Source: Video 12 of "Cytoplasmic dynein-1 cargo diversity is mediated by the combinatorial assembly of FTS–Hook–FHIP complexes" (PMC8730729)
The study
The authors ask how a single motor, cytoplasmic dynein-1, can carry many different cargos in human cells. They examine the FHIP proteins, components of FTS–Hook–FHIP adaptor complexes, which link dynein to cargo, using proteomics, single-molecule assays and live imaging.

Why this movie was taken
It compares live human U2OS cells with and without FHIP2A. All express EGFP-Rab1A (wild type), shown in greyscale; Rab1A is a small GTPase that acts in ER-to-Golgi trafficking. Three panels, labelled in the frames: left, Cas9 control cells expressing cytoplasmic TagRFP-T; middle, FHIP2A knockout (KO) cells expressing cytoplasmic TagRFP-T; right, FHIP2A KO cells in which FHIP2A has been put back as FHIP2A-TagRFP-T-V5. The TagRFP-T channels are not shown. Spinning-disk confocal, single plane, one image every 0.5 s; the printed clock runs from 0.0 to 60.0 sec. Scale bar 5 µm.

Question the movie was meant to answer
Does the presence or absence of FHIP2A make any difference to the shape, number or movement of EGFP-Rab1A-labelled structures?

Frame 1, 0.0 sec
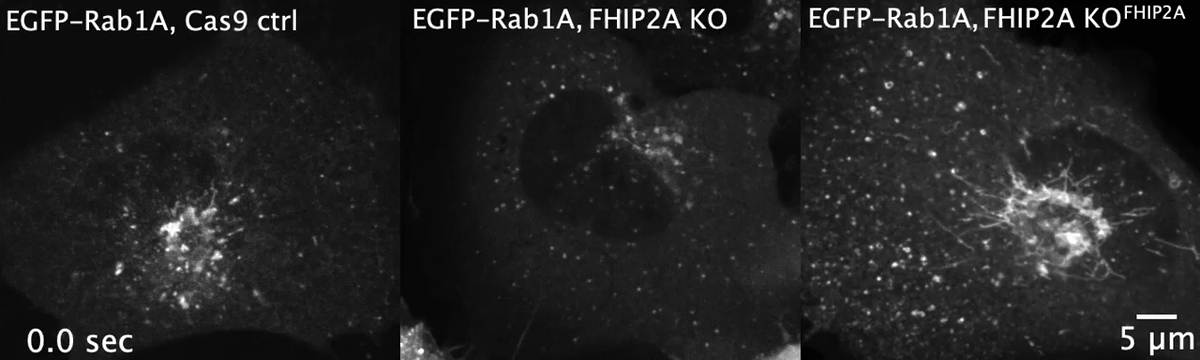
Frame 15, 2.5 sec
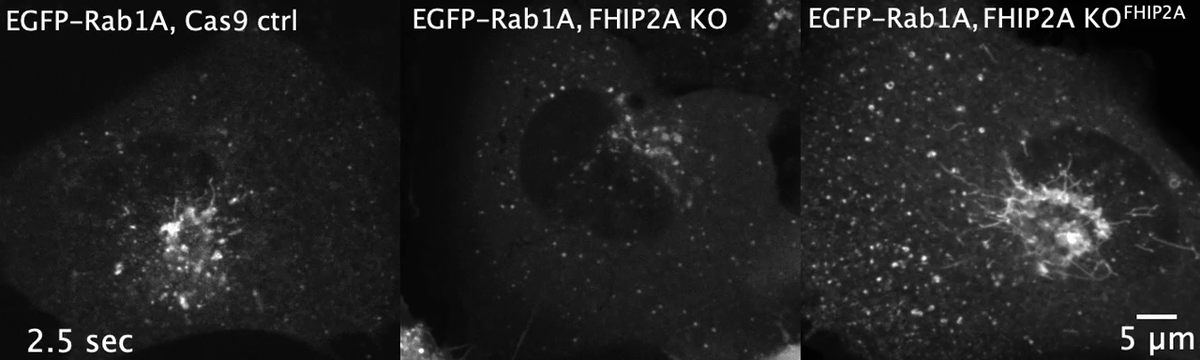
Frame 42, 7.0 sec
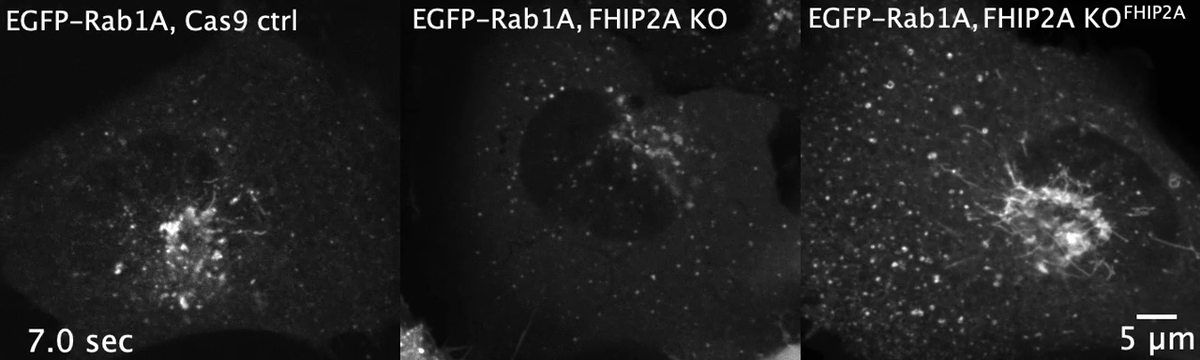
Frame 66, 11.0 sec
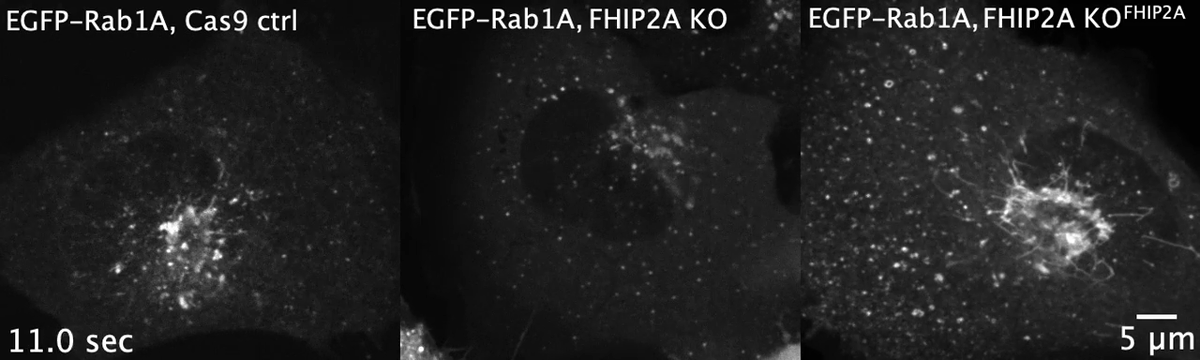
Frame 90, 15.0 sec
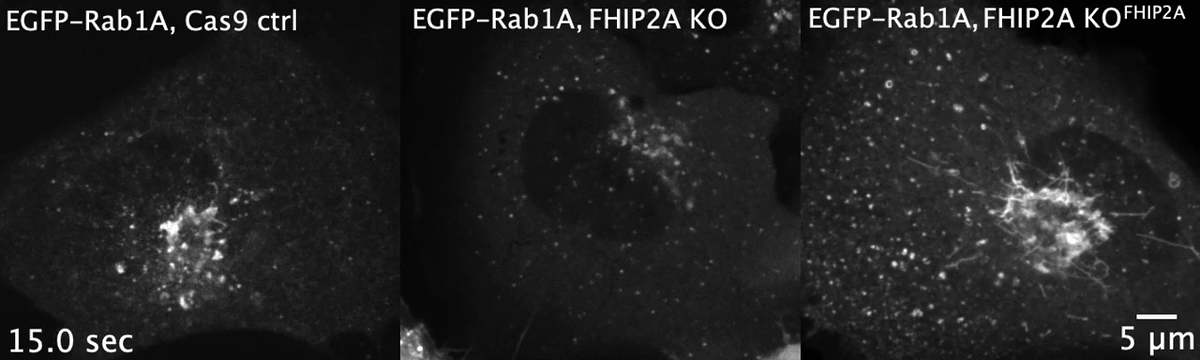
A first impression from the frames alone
Add-back tubules are long and stay attached, whereas control tubules are short but travel far as free carriers. Seen: the add-back cell has many tubules that lengthen, branch and recoil around fixed points, yet the longest whole-tubule journeys are in the control (2-3 µm tubules running about 6.5-8 µm). Inference: excess FHIP2A may favour tubule extension over scission, or may add pulling force without releasing the anchor, so membrane becomes tubule instead of free carrier. That would be a change in carrier maturation rather than in motor speed. Known: dynein depletion can itself tubulate ER-to-Golgi carriers [PMC4021352], so more tubules need not mean more dynein.

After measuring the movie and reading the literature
Long anchored tubules beside free ones, not instead
One rescued cell grows many long, anchored membrane tubules while one control cell shows short free ones that travel far, but all three rescued cells examined for it also have free tubules, and the paper's counts of over 50 cells per group show no difference between control and rescue in the number of moving tubules and nearly equal mean lengths.

The tests this idea needs, scission rate and attached versus free tubules at matched expression, could not be made here. What follows concerns one control cell, one add-back cell, and two further add-back cells without mutant Rab1A.

Rab1A marks membrane moving between the ER and the Golgi, partly as tubules. The first reader saw long, anchored tubules in the cell with FHIP2A put back and short, far-travelling ones in control, and proposed that excess FHIP2A favours extension over scission.

Much of the description holds. The add-back cell has 27 elongated objects per frame against 16, and 7.3 against 2.6 longer than 3 µm. Its tubules branch and lengthen about stable bases. In control, tubules a little over 2 µm long travel 5.7 to 8.2 µm in four tracks, two of them followed by eye at least in part.

"Stay attached" is too broad. Two add-back tubules are free, and one of them moves about 4 µm into the Golgi. The shortage of long runs, 2 tracks over 4 µm against 7, is insecure: control journeys pasted into add-back frames were recovered in only 4 of 20 cases, or 8 of 20 when brightened.

Other movies are mixed. Free tubules travel about 5 µm in 2 of 2 further add-back cells, and neither has the dense network. But one of them has a long tubule that stays near one place for a minute, and its Rab1A channel gives fewer automatic long runs than the three Hook-expressing cells. These points favour the first reader. Against him, those Hook cells have tubules as long as the add-back cell's.

The source paper weighs more. In 55 control and 54 add-back cells, motile tubule number does not differ, and mean length is about 2.3 µm in both. A blot shows excess FHIP2A in the add-back line, though not in this cell. One add-back replicate has a higher mean count.

I favour cell-to-cell variation, sharpened by crowding and perhaps high Rab1A, at about 70%; the cause is inferred. Because the paper left out tubules that never moved from their place, a rise in the attached fraction remains possible, at about 10%.

The nearest known result I opened is tubulation of ER-to-Golgi carriers after dynein depletion; long Rab1 carriers after Arp2/3 inhibition are also known. Two searches gave no paper reporting this for FHIP2A excess.

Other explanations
1. Excess FHIP2A favours extension over scission (first reader): about 12%. For: the add-back line has far more FHIP2A than control by blot (Fig 4 supp 1B; the level in this cell is not shown); anchored tubules; fewer automatic long Rab1A runs in 2 of 2 add-back cells with wild-type Rab1A. Against: free tubules in 3 of 3 add-back cells; population number and length match control. Untested: scission.
2. High EGFP-Rab1A in this cell drives tubulation: a possible contributor, about 35%, not exclusive. For: brighter panel. Against: panel grey levels are not calibrated; the Video 1 cell is not described as expressing EGFP-Rab1A, yet has many tubules.
3. Measurement only, no difference between the two cells: about 5%. For: a check. Against: the network is plain by eye.
4. Excess adaptor lowers effective dynein pull, as in dynein depletion: about 3%. Against: carriers reach the Golgi and motile number is rescued.

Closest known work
PMC4021352 (opened, abstract passages) is nearest: dynein depletion reduces motile ER-to-Golgi carriers and tubulates them. Same: motors, tubule form and motility of ER-to-Golgi carriers. Differs: motor loss, not adaptor excess. What would be left as new is a raised attached fraction with excess FHIP2A, which is not shown here.
PMC8730729 (source, read in passages): same cells; number and length reported, not attachment or run length.
PMC8750537 (opened in passages): Arp2/3 inhibition gives unusually long RAB1 carriers less prone to reach the Golgi. Differs: actin and acetylated microtubules perturbed.
PMC7390636 (opened in passages): Rab1-dependent carriers leaving ER exit sites; background.
PMC4530959 (not opened, search opening only): PKA needed for fission and fusion of Golgi-to-ER retrograde tubules.

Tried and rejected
Automatic comparison of run lengths: not usable as proof either way, because tracks are lost in the add-back cell. Bright smooth path at upper left of add-back: a round vesicle-like body. Track lengths of 7.1 µm (Video 1) and 8.4 µm (Video 11) overstate the hand-checked displacement of about 5 µm. Drift, saturation and repeated frames do not explain the contrast. Corrected on re-reading: only two control runs, not the 5.7 µm one, are supported by the close-up; and a persistent long tubule in Video 11 WT counts in favour of the first reader.

